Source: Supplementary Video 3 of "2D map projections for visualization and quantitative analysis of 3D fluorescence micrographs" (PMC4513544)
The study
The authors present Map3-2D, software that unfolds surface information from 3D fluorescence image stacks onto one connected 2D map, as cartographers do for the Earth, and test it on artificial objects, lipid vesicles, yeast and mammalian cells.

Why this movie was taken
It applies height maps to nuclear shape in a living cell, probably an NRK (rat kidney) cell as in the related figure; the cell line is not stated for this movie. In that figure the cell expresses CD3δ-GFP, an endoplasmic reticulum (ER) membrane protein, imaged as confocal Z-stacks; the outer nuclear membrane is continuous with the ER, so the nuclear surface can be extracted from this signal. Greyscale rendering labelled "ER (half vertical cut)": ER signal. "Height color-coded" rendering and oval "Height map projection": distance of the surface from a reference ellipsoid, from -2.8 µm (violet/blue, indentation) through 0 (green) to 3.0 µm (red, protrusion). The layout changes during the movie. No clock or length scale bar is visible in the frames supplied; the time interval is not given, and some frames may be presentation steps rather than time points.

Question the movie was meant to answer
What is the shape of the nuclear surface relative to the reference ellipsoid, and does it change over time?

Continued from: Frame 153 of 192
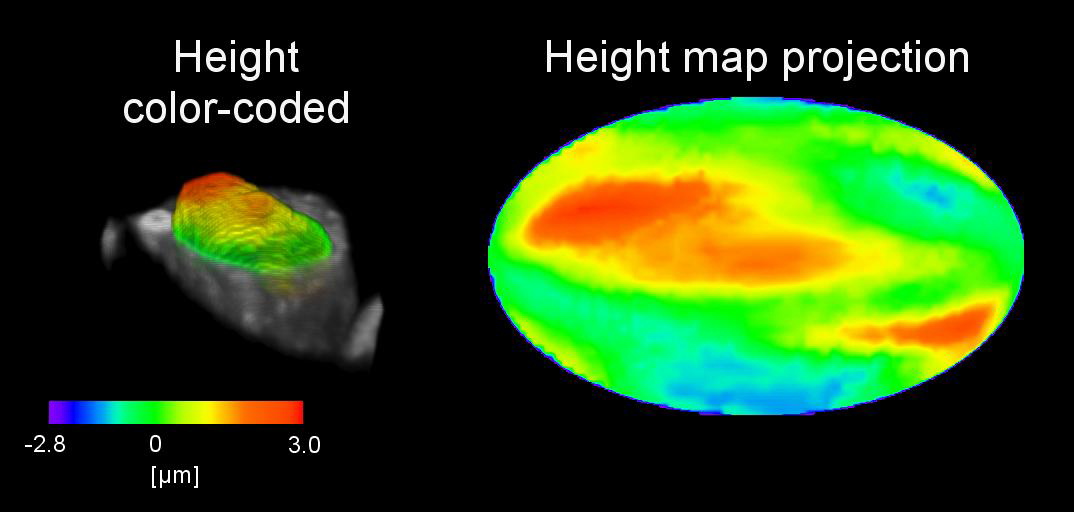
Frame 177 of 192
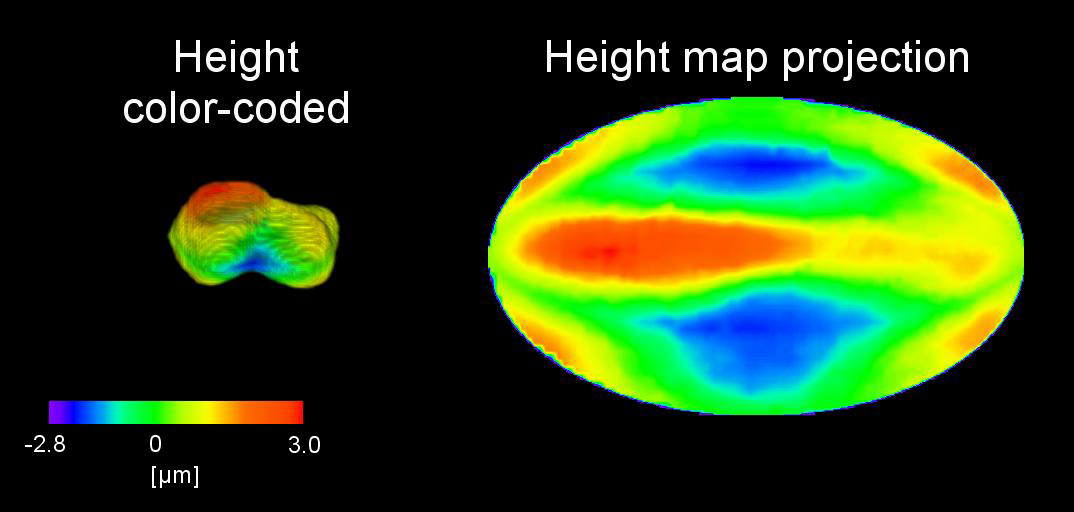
The nucleus folds again late in the series. The trough already lying on its lower side deepens from about -1.5 to -2.5 µm within two frames, while the exposed face stays convex, so the late smoothing I described applied only to that face. As the trough eases to about -2.2 µm, a second indentation of similar depth returns across a lengthening ridge.

The opening series then starts once more, now without the surrounding ER, so what follows is a clearer view and not independent evidence of repeated folding. The nucleus is first a dumbbell: lobes protruding about 2.7 and 1.8 µm are joined by a narrower bridge with a deep pit at its edge. The pit shrinks as the bridge thickens, but a mid-flank groove soon replaces it, partly fills, and then deepens again to about -2.2 µm as the nucleus becomes compact with a notched lower face. A ridge of about 2.7 µm rises, and by now a second groove of similar depth lies across it, apparently on the hidden side.

Paired grooves beside a ridge suggest load from more than one side, with nuclear contents probably displaced into the lobes. Unlabelled cytoskeletal forces remain only a candidate. Rotation against a non-spherical ellipsoid could shift the grooves and alter their heights, but is unlikely to create this whole pattern.

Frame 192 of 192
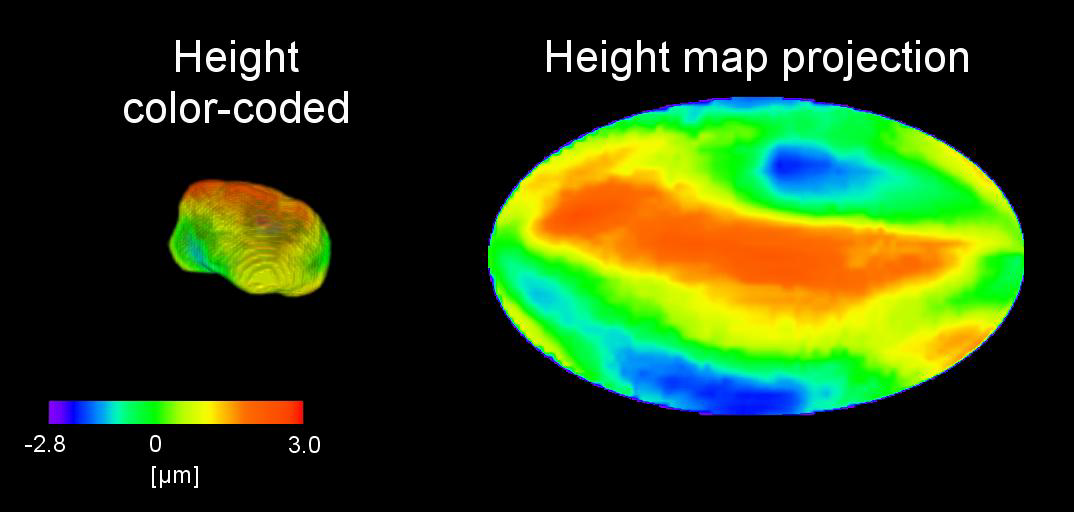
The nucleus partly unfolds and then folds again, ending the movie still deformed. The flank groove survives one more frame, then fills in a single frame from about -2 to -0.5 µm. The opposite groove stays near -2.2 µm three frames longer before shallowing to about -1.3 µm, and a short-lived indentation near -1.9 µm appears below the taller lobe. The smaller lobe's tip protrudes by about 2 µm. A trough on the lower side remains between about -1.5 and -2 µm throughout this unfolding, then deepens quickly to about -2.5 µm and visibly notches the nucleus's lower face. The fold is therefore the deepening of an existing trough. It eases to about -2.2 µm as a second indentation of similar depth returns across a ridge that broadens along most of the nucleus.

These heights replay the late series, so they are not a second folding event. Rotation could move the folds and change some heights, but roughly allowing for it removes only about a tenth of the step in which the late fold deepens. Repeated local loading of a compliant lamina and chromatin, perhaps cytoskeletal, remains the likeliest but untested cause.

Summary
The nucleus is a deformable compartment. Its outer membrane is continuous with the CD3δ-GFP-labelled ER, so ER signal outlines its shape. From other work, lamina and chromatin resist cytoskeletal loads; none of these is labelled here.

Without a clock, times are frame numbers. One series of 32 time points is replayed six times (starting at frames 1, 33, 65, 97, 129 and 161), so I treat it as one history. The nucleus begins as a dumbbell, with lobes about 2.7 and 1.8 µm above the ellipsoid and an indentation near -2.7 µm beneath the narrower one (frame 129). That indentation shallows, a flank groove opens, and the surface is flattest by frames 136–137. The flank groove returns (138–146) beside a ridge reaching about 2.7 µm, and a second groove forms a waist (145–146; also 49, 113, 177). The flank groove fills within one frame (147), the opposite one after frame 149. A trough on the lower side then deepens to about -2.5 µm (155–158) and eases, and the nucleus ends ridged, with two indentations near -2.2 µm (frame 192). The surrounding ER and cell outline also rearrange.

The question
The nuclear surface is not ellipsoidal, and its shape very probably changes. Heights span about -2.7 to 2.8 µm: first two lobes and a deep indentation (frame 129), finally a long ridge between two indentations (frame 192). Intermediate maps (129–160, repeated exactly in 161–192) show folds deepening, filling and returning. Rotation against the fixed ellipsoid could shift this pattern and alter heights, but roughly allowing a rigid nucleus to turn and slide still leaves about 60–90% of the map change, depending on the interval and assuming plausible ellipsoid proportions.

Two limits matter. Many grooves bottom out near -2.2 µm at the same two map positions, so a single height may miss their true depth. Relief also jumps between neighbouring time points, so sampling is coarse or the extraction noisy.

The movie answers shape clearly and change qualitatively. It answers rate and cause not at all, because the interval is unstated, forces are unlabelled and only one cell is shown.

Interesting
1. The nucleus folds and unfolds locally, with one groove filling in a single frame (146–147) while its partner persists. This could mean brief, local loading of a compliant envelope. In fission yeast, which lack lamins, microtubules drive smaller envelope fluctuations (PMC4490570). I am fairly confident of the folding, not of its cause. Image actin, microtubules and lamin together, then depolymerize each filament or disrupt LINC complexes; a chromatin marker would measure rotation.

2. A tall ridge lies beside indentations on more than one side (frames 145, 177, 192). Opposed loads may squeeze nuclear contents into it. Mean height over the map also swings from about -0.2 to 0.2 µm and back to -0.3 µm (129, 142, 146), so apparent volume may not be constant. Confidence is moderate for the pattern, low for the mechanism. Compute volume and area from the extracted surfaces, and track chromatin for displacement into the ridge.

3. Bright, sometimes ring-like ER bodies lie beside a lobe (frames 1, 129) or next to a dent, not directly over the deepest indentation, and one leaves the section before the waist is sharpest (16–18). They are probably ER stacks or whorls, induced by expression or by ER stress, which forms ER rings in NRK cells (PMC8026990), and unlikely simple indenters. Confidence is low to moderate. Electron microscopy, lower expression, a PERK inhibitor and correlating body position with height in many cells would test this.

